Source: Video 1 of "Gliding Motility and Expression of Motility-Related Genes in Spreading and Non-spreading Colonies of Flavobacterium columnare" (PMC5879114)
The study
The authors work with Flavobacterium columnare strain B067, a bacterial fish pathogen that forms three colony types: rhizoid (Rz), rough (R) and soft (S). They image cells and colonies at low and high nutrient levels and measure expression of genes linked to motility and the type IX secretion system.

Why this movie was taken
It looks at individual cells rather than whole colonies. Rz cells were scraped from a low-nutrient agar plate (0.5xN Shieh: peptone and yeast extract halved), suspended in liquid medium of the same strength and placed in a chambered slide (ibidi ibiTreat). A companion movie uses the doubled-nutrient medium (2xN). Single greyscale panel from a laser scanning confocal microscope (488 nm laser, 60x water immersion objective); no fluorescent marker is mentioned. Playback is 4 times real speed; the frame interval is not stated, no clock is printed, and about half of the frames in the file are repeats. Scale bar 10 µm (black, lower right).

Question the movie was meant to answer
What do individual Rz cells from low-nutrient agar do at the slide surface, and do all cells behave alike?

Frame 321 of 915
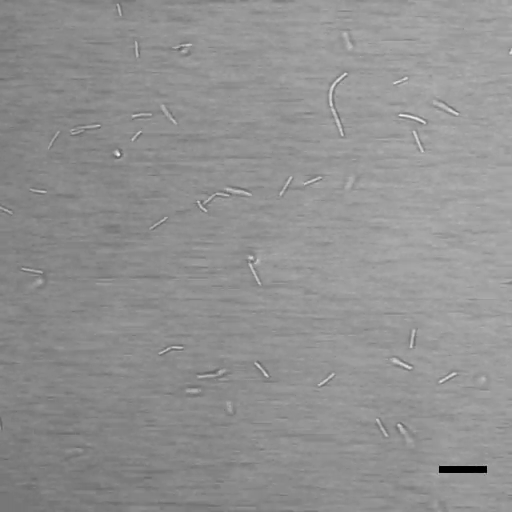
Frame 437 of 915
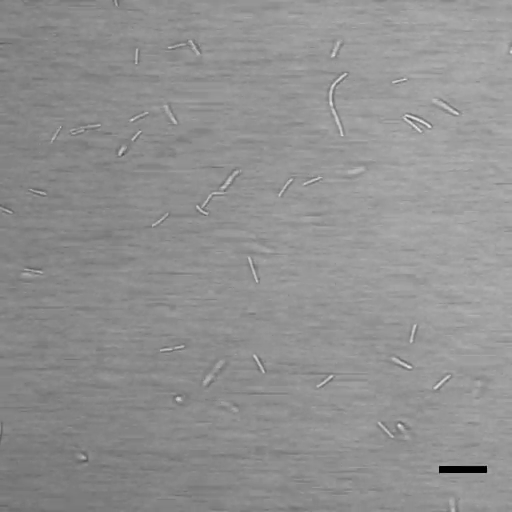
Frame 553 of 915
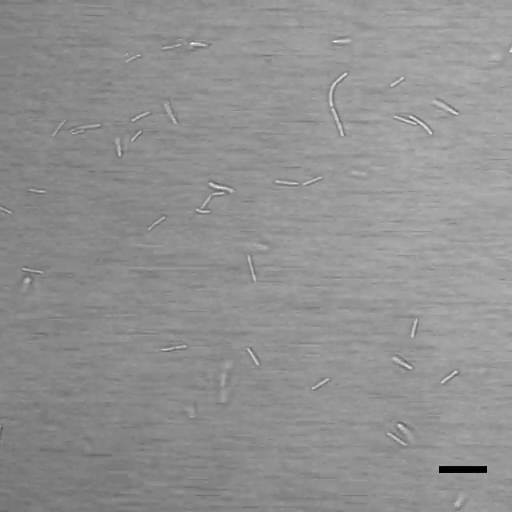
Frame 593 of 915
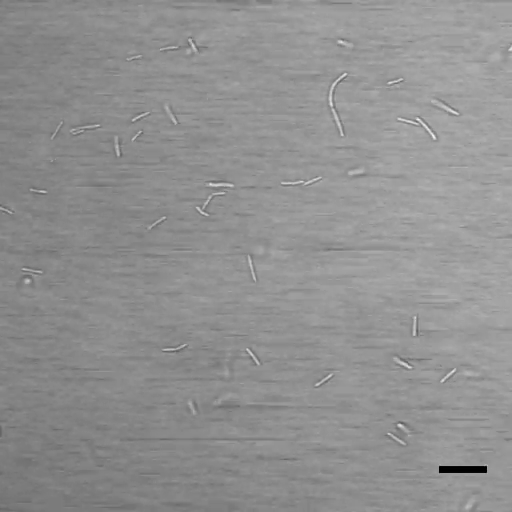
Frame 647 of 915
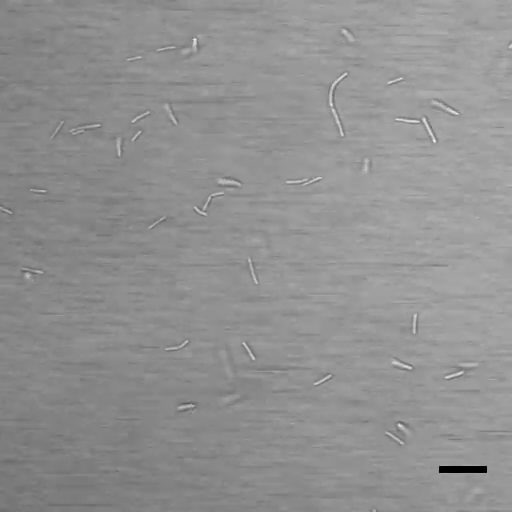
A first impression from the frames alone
Slow lengthwise run of about 6 µm in one direction, then a sharp turn. The notes report this rod in steps of about 1.5 µm. Across the contact sheets the steps add up: from about 340 to 732 it advances roughly 6-7 µm up and to the left, close to its own long axis, with no obvious reversal. It then swings more than 50° through vertical (732-784) and stays there. An earlier swing of about 80° in the opposite sense preceded the run (roughly 205-288). Turn, lengthwise run, turn would fit weak gliding in which grip position changes at the turns (inference). It is one of the longest persistent paths of a focused cell here, and judging single intervals hides it.

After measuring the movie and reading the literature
Ordinary slow gliding with a turn and reversal
One rod-shaped bacterium slid slowly end-first for about 8 micrometres, after a pivot that swapped its leading end and before a second pivot that did not; this is the gliding that the authors already describe for this movie.

What could not be tested comes first: no inhibitor-treated or gliding-deficient cells of this strain were filmed in a matching way, so the motor behind the movement is inferred.

The movement itself is real. One isolated rod, tracked in 457 of 458 decoded frames, moved end-first in one direction from frame 289 to 741: 8.1 µm net, with 7.99 µm forward and 0.18 µm backward, and steps about four times larger along its axis than across it. In the reader's window, 341-733, it covered 6.7 µm. Of 29 successive steps, 28 had the same sign. Shuffling step signs rarely gives such a run: after correction for 35 tracks p is about 0.002 at 16-frame steps and 0.02 at 32-frame steps, though at 64-frame steps it is no longer significant. Stuck neighbours stayed put and other cells' velocities were uncorrelated with this one, so drift and shared flow are unlikely.

The two turns that bracket the run differ. Before the first, the cell had already glided 4.4 µm lengthwise with its lower-left pole in front. Around frames 229-277 it swung 70-80 degrees about a point near its rear, and the former rear pole then led. So this turn is also a reversal. The second swing, about -75 degrees at frames 749-793, kept the same leading pole while the cell slid. A pole change therefore goes with one of two swings. 'Grip changes at the turns' is plausible for the first and weak for the second; adhesion sites cannot be seen.

The cell is the extreme of a few movers. Three of 35 tracks have long one-way runs that survive correction; two more of similar length do not. In the high-nutrient Rz movie one visible 4.7 µm run is not significant among 75 tracks. The R-type movie has none among 45, but was filmed under agar. A possible rule that cells pivot in their rear half held in 3 of 3 large swings, but in only 6 of 11 when smaller swings were counted, so it is not claimed.

The source paper already states that cells in this movie glide straight, occasionally attach by one end, rotate and change direction. None of its four figures plots this, and the supplement text adds nothing. Similar run-and-turn behaviour, and its block by a protonophore, are published for F. johnsoniae.

Verdict: a correct observation of ordinary gliding, already described; only the one-cell numbers are added.

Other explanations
Passive (Brownian) sliding of a weakly held rod: about 4%. For: slow, with pauses; p=0.0135 at 64-frame steps. Against: 28 of 29 steps one way, corrected p about 0.002 and 0.02 at finer steps. Pushing or pulling by the blurred neighbour: about 2%. For: it lies nearby early on. Against: no contact seen at either turn in the frames viewed. Flow or stage drift: below 1%. Against: stuck cells still, other cells uncorrelated. Detection error or identity swap: below 1%. Against: continuous track, isolated rod by eye.

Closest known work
Nearest: PMC5879114 (source, opened): same movie and same behaviour in words; what is left is only the numbers for one cell. PMC12239597 (opened at passages): F. johnsoniae wild type makes long runs, then quick turns by back-and-forth motion or rare head-on flips, about 2 µm/s; same pattern, different species. PMC8986121 (opened at passages): F. johnsoniae glides on glass at 1.7 µm/s and CCCP blocks it reversibly, the inhibitor test asked for, in a relative. PMC13236525 (opened at passages): wild-type F. columnare glides on glass and an sppA deletion is defective; no pole-resolved turn in the passages read. PMC9870892 (abstract only): gliding F. johnsoniae cells rotate about their own axis.

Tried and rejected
Drift, shared flow and identity swap: tested, not supported. A rear-pivot rule: 3 of 3 large swings, but 6 of 11 at the lower threshold, so dropped. Claim of many significant runners: cut to 3 of 35 after correction. Nutrient comparison: rejected, Video 2 is crowded with longer cells and short tracks, and its best run is not significant after correction. Video 5 as a negative control: under agar, so not matched. The swing search in Video 2 returned none under strict filters. Speed in µm/s not computed because the file's frame rate is unavailable; mean 0.017 µm per file frame.

